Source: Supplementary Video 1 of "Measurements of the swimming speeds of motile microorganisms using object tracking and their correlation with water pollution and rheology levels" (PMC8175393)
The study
The authors film free-swimming Paramecium aurelia, a single-celled ciliate, in media of different viscosity or containing set amounts of metals, an antibiotic or volatile organic compounds. Software follows each cell and its speed is calculated.

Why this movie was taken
It is the example of the tracking method. A title card says the cells are in water with zinc at 1X PL (permissible limit; zinc chloride, 5 mg/l in the paper). Cells swim in an open PDMS well, 1.3 × 1.1 mm and 1 mm deep, filmed by inverted light microscopy (5x) at 15 frames/s at room temperature; recordings last 3 min. No fluorescent marker is described. A MATLAB script with a Kalman filter gives each cell an ID number; in a related supplementary figure the ID is in a yellow box and each path colour is one cell. Text cards occupy some frames. Exposure time, playback speed and the panel layout, if any, are not stated.

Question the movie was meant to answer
How do individual Paramecium move in the well, and how does the software label and follow them over time?

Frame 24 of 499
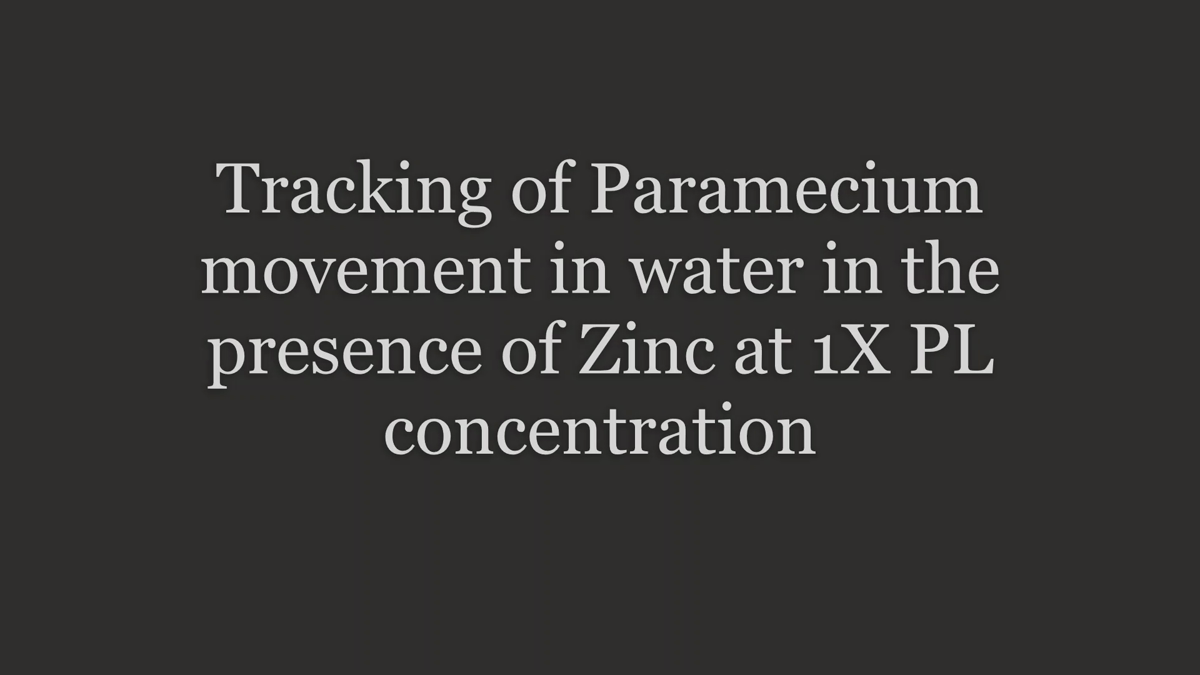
Paramecium aurelia is a single cell, typically 100-150 µm long, that rows itself through water with thousands of cilia. From other work, dynein motors burn ATP to slide the microtubules inside each cilium, and neighbouring cilia beat slightly out of phase, so waves of beating sweep the surface and drive the cell forward along a helix. At this scale viscosity dominates and the cell cannot coast, so its speed directly reports ciliary output. The membrane does the steering: when the front end hits something, the cell depolarises, calcium enters through voltage-gated channels in the cilia, and the beat reverses. The cell backs up, pivots and sets off in a new direction, while hyperpolarisation speeds forward swimming.

The well is only about ten body lengths across, so cells should meet walls often. The experiment asks how cells swim there in zinc at the permissible limit. Zinc could plausibly alter ion channels, motors or energy supply, but tracks alone cannot say which, and a zinc effect would need a comparison with untreated cells.

No cell is visible yet; the frame is a title card naming the zinc condition, so the cells' swimming state, and any response to the metal, is still unknown.

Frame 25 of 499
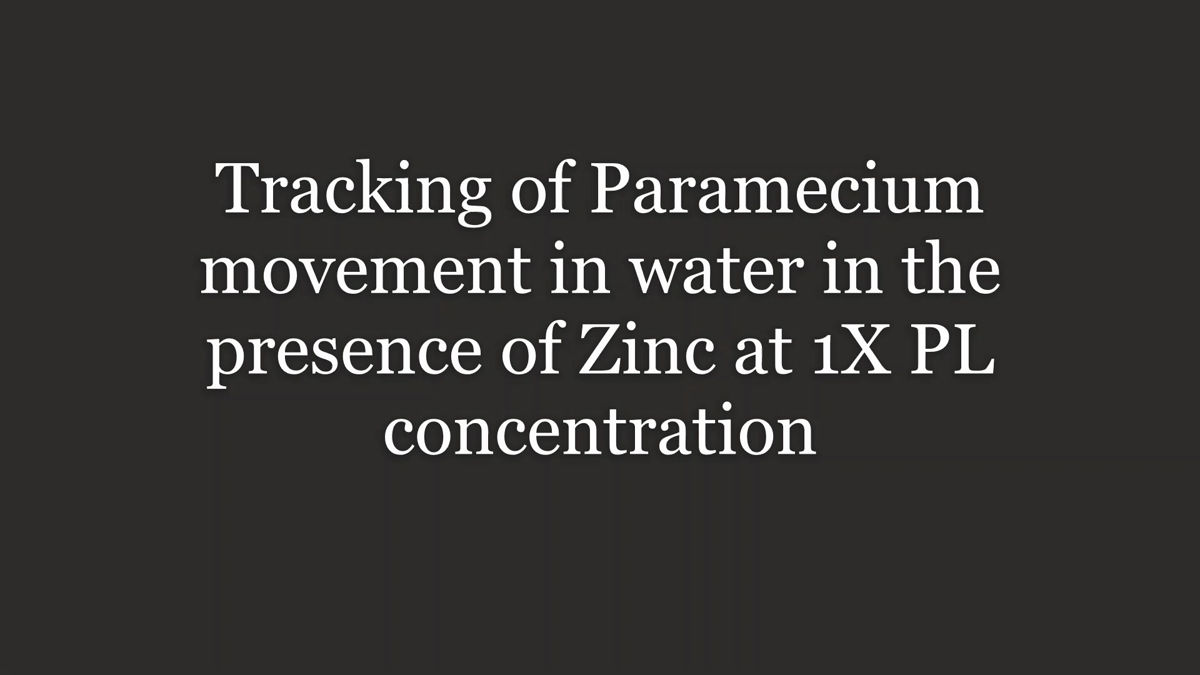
The Paramecium remain out of view: the title card naming the zinc condition is still showing, and its lettering has only finished fading in. Nothing about ciliary beating, steering or a zinc response can be read from this interval, and the earlier note stands.

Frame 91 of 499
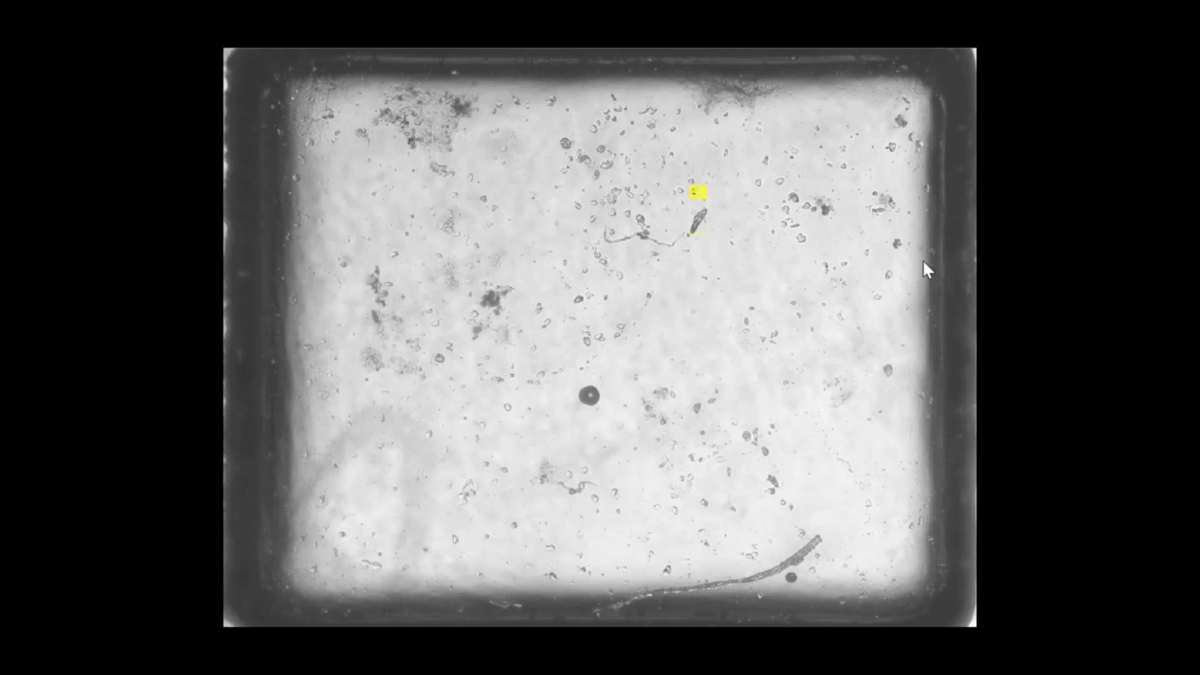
One slender Paramecium is now in view in the upper part of the well, its long body intact, and the software has boxed and numbered it. Zinc at this dose has therefore not lysed this cell, but a single still cannot show whether its cilia are driving it forward, reversing or idling, or which end leads. A second elongated body of similar length lies along the shadowed lower wall, paler than its surroundings and not yet boxed. It is probably another Paramecium, though its outline is faint.

None of the stationary particles carry a label. The tracker probably picks out objects by movement, which would mean the boxed cell was swimming when detected, but selection by size or contrast is also possible; poor contrast in the shadow could explain the missed body.

The boxed cell spans only about a twentieth of the well's width, roughly 60 µm, so my earlier ten-body-length estimate was too low for this cell; it may be small, or foreshortened by tilting into the 1 mm depth. One end points at the tip of a thin filament, probably debris. Touching that with its front end could trigger an avoiding reaction as a wall would, though none is visible yet.

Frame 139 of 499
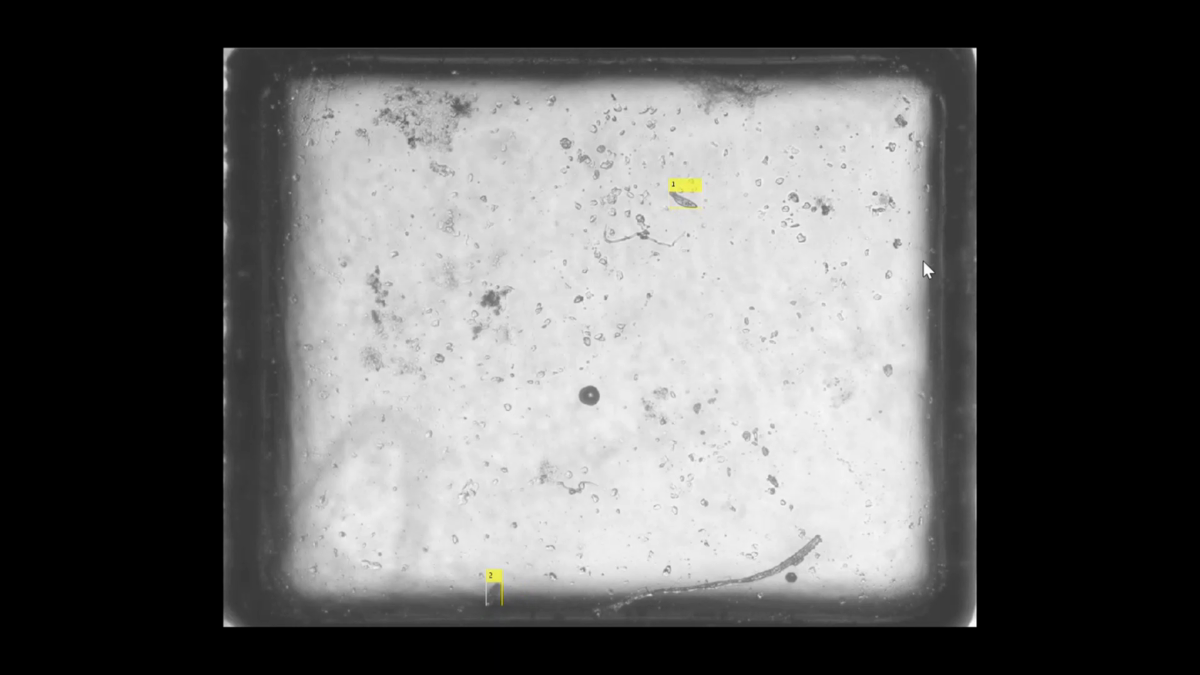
Cell 1 appears to carry out an avoiding reaction beside the filament. It backs away by about a quarter of its length while starting to turn, then pivots by roughly a right angle in all, so that the end once pointing at the filament swings round to lead, and it moves off by about 0.6 of a body length, near its new axis. Contact probably depolarised the front membrane, letting calcium into the cilia and reversing their beat; the pivot and new heading would follow as calcium was pumped out. Touch itself is not resolved, and a spontaneous turn could look similar. This cell can still row and steer in zinc. Its net shift is under one body length, but with playback speed unknown that cannot be called slow swimming.

The pale body at the shadowed lower wall is a second cell. It slides along the wall and is labelled 2, then fades and its label reads "predicted" for several positions, the box creeping on in nearly the same direction. A plain 2 returns once a dark body appears, now pointing steeply away from the wall, so the cell turned while it was hidden. The Kalman filter holds the identity through that turn, though not proving it is the same cell.

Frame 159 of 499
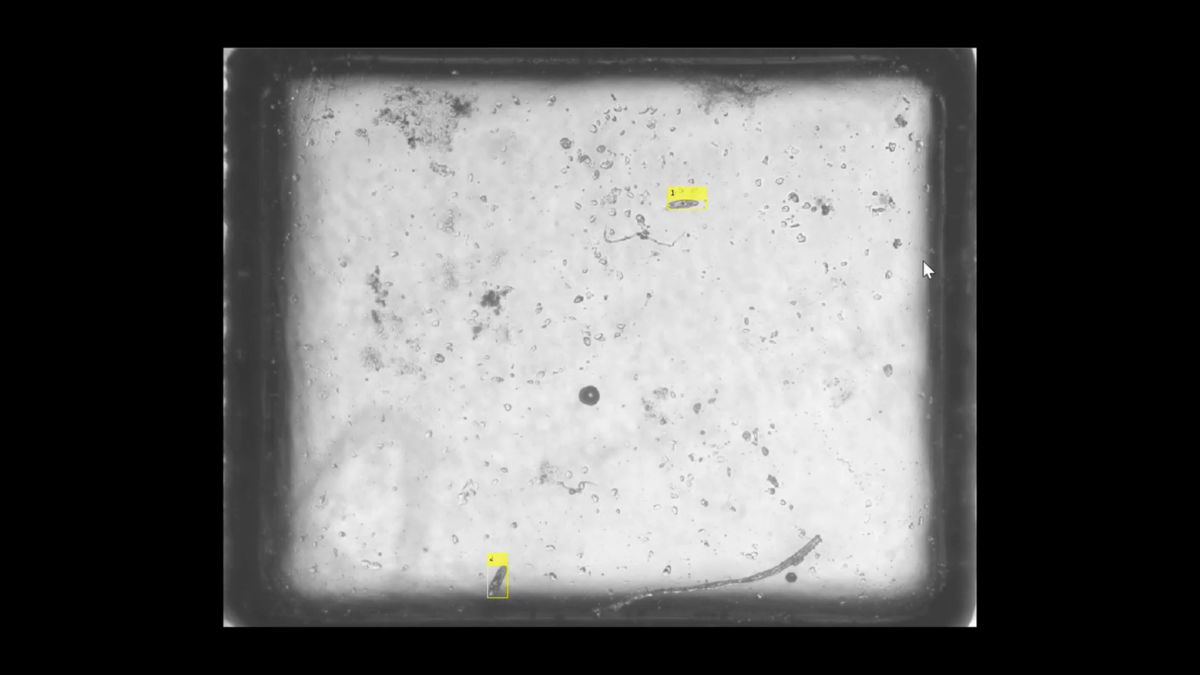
Cell 2 is leaving the wall under its own ciliary power. It advances about half a body length from the shadow into the open well, travelling close to its long axis while that axis tilts slightly. A drifting body would not be expected to keep to its axis like this. Most debris stays put and the few loose particles in the well creep more slowly than the cell, which argues against bulk flow carrying it. The cell may be swimming forward after a turn at the wall, or backing away on reversed cilia. Its turn was hidden in the shadow and its front end is unclear, so I cannot tell which.

Cell 1 gives up the heading it had just taken. After one more small advance it slips back by roughly a tenth of its length and its axis swings by about 25-30 degrees, in the opposite sense to its first pivot, bringing the end that had been leading back toward the filament. Backing combined with turning looks like a second, weaker avoiding reaction, so another brief calcium-driven reversal is likely. In other work the body revolves as it swims, so successive turns can go either way (PMC8208649). The label hides the space just ahead of the cell, so a touch there can be neither seen nor excluded.

The box follows cell 2, but its blurred digit cannot confirm a constant ID.

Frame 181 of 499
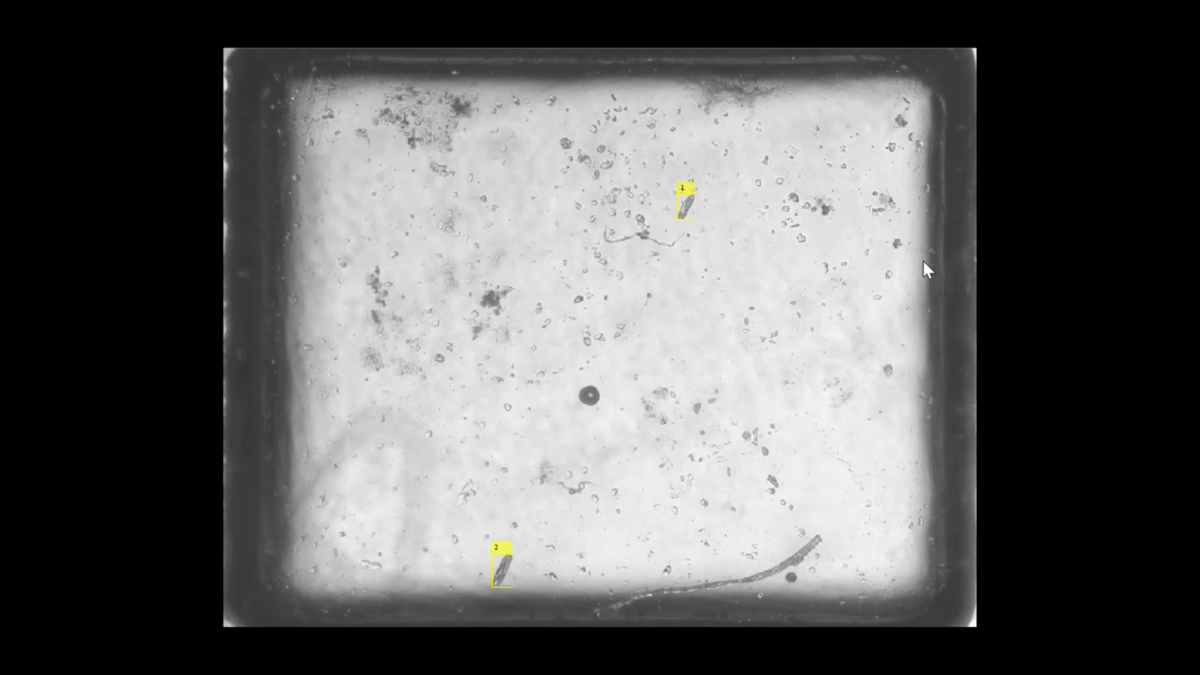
Cell 1 is still turning rather than travelling: in the same sense as before, its long axis swings smoothly by about 60 degrees while the middle of its body shifts only about a tenth of its length. Turning on the spot needs torque with almost no net thrust, so its cilia are probably beating in different directions on different parts of the body. In other work on Paramecium, this happens in the avoiding reaction as cilia recover unevenly from calcium-driven reversal. The end that led its short advance now points toward the filament again, so the cell is undoing its first escape turn. Repeated reorientation, or loose attachment near mid-body, would fit.

Cell 2 adds about a third of a body length away from the wall, still close to its long axis. This supports ciliary propulsion along that axis, though forward and backward swimming remain unresolved. Its label is again readable as 2, so the tracker has kept that ID. The contrast between the two cells in the same zinc medium argues against uniform arrest, but says nothing about whether zinc slows them.

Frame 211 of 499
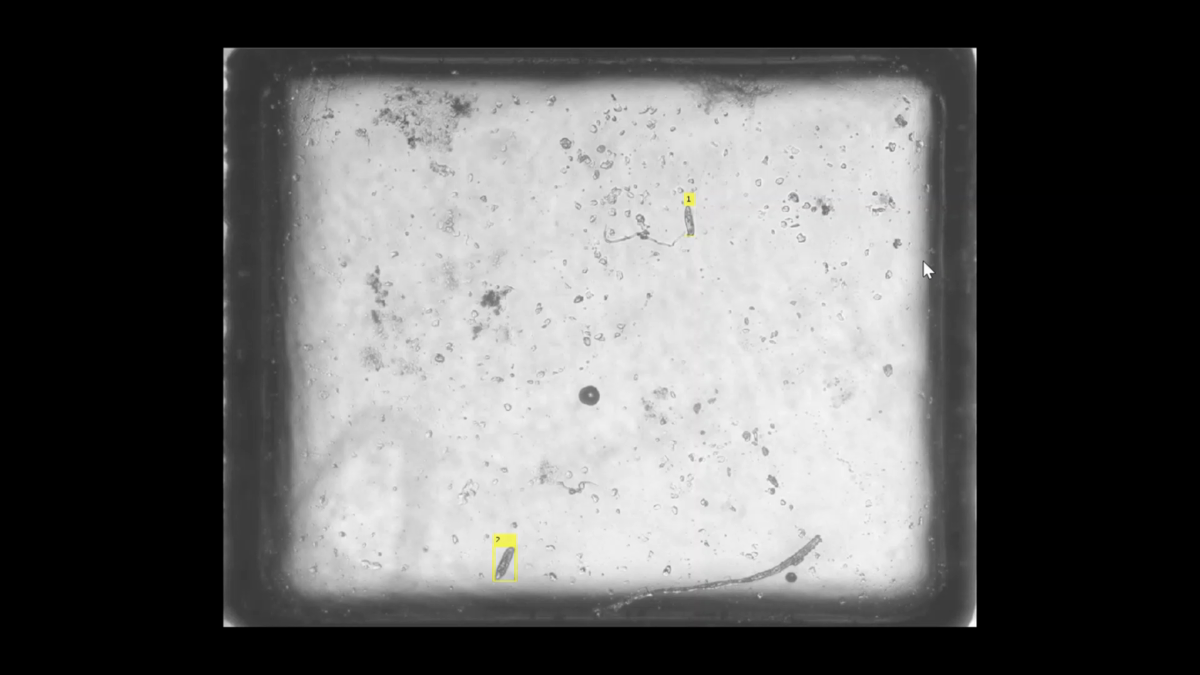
Cell 1 has changed from turning on the spot to travelling, so its cilia now seem to beat in a more common direction, with more of their force becoming net thrust. Its axis swings early by about 30 degrees, then settles while the cell advances roughly half a body length, steadily and nearly along its axis, with the end nearer the filament leading. This fits recovery of coordinated beating as calcium in the cilia falls after an avoiding reaction, though no calcium is measured. It also weakens my idea of mid-body attachment, unless the cell has just come free. The leading end passes close beside the filament's tip without recoil, so either it has not touched or the contact was too weak to reverse the cilia.

Cell 2 keeps its heading but adds only about a quarter of a body length in a longer interval, so it has slowed to roughly half its earlier rate. Weaker beating, or beating at a less effective angle, could explain this, as could motion in depth; zinc cannot be singled out.

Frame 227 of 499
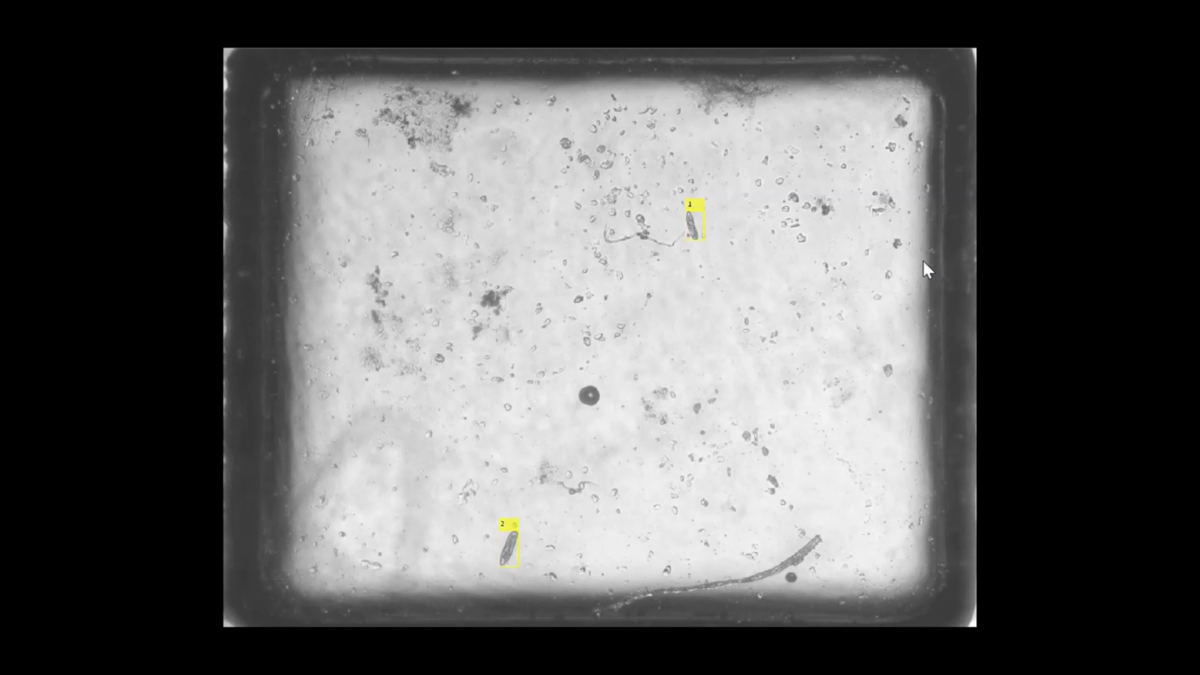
Cell 2 has sped up again. It advances about 0.4 of a body length farther from the wall in a shorter interval than the last, at roughly three times its recent rate and close to its initial pace. It stays nearly aligned with its long axis, so its cilia are probably delivering more axial thrust again. The earlier slowdown was therefore transient, which argues against a simple progressive loss of propulsion in zinc, though movement in depth could still distort the apparent speed. Its leading end reaches a small particle without visible recoil.

Cell 1 does the opposite: it creeps less than a fifth of a body length past the filament's tip early on, then almost stops, tilting only slightly. My suggestion that coordinated beating had recovered was too optimistic. Paramecium elsewhere can settle against surfaces with the touching cilia stilled; that, weak adhesion or poorly aligned beating could explain this pause, but cilia are not resolved.

Both cells keep their IDs despite these different speeds.

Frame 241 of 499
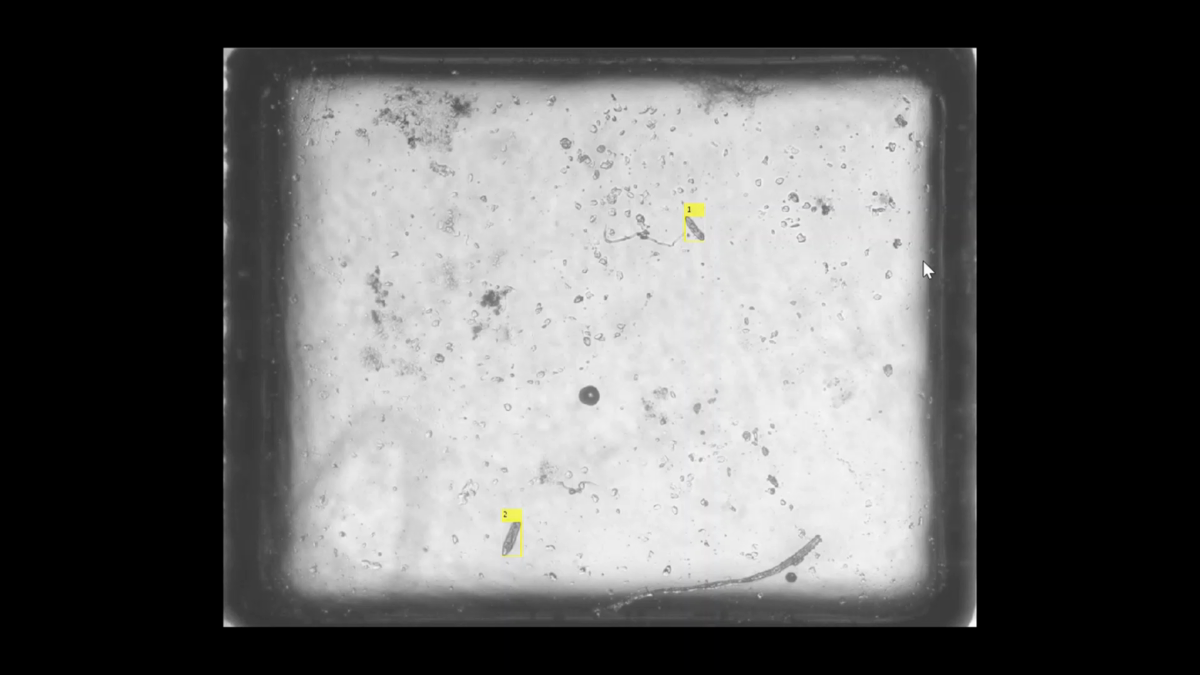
Cell 1 ends its pause by turning again rather than swimming off. Its long axis swings smoothly by about 20-25 degrees while mid-body shifts only about a tenth of a body length, and the end that had passed the filament's tip turns away from it. Its apparent length barely changes, so this is mostly turning in the image plane. Unequal ciliary thrust around the body is still the likeliest cause. Quiet settling no longer fits, though loose contact that lets the cell swivel could.

Cell 2 advances another 0.3 of a body length away from the wall, evenly through the interval and at nearly its previous rate, so its recovered propulsion is holding. Its leading end reaches or passes the small particle without recoil; they may be at different depths, or the touch too weak to open enough calcium channels to reverse the cilia. This long, steady run makes forward swimming more likely, because touch-evoked reversals in Paramecium are usually brief, but unknown playback speed leaves that unproven.

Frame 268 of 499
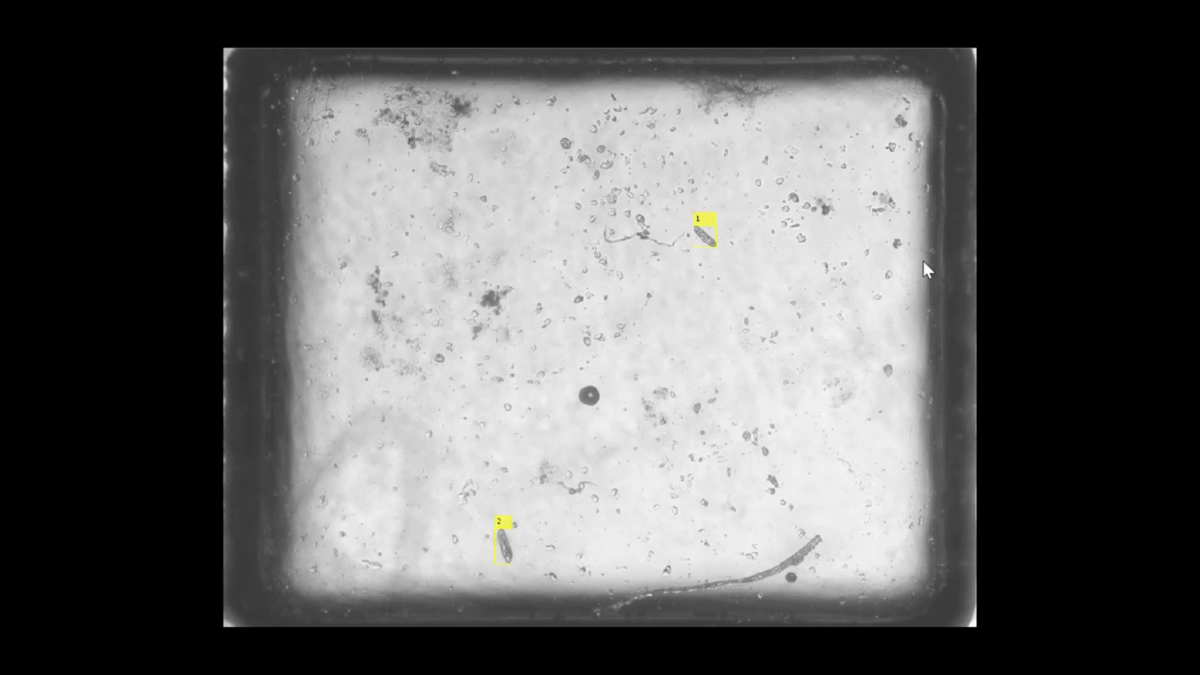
Cell 2 performs what looks like a clear avoiding reaction. It first nearly stops, then backs toward the wall by about 0.3 of its length while starting to turn. With its retreat over, its axis keeps swinging, about 40 degrees in all. Backing and then pivoting is the sequence expected when calcium entry reverses the cilia and they recover unevenly. It also supports the end facing away from the wall as the front, so the earlier long run was probably forward swimming. That front had overlapped the small particle for a short time before the cell backed off, and the particle is now left just beyond it. Delayed contact may have triggered the reversal, correcting my impression that the cell passed freely: in P. tetraurelia about two-thirds of touch-triggered avoiding reactions come some 150 ms after contact (PMC10206458). A spontaneous reversal is still possible.

Cell 1 goes the other way, gaining nearly half a body length away from the filament, close to its long axis and speeding up late while turning only slightly. More of its ciliary force is probably axial again, and any lasting attachment now looks unlikely.

Both behaviours persist in zinc, and both IDs survive the changes.

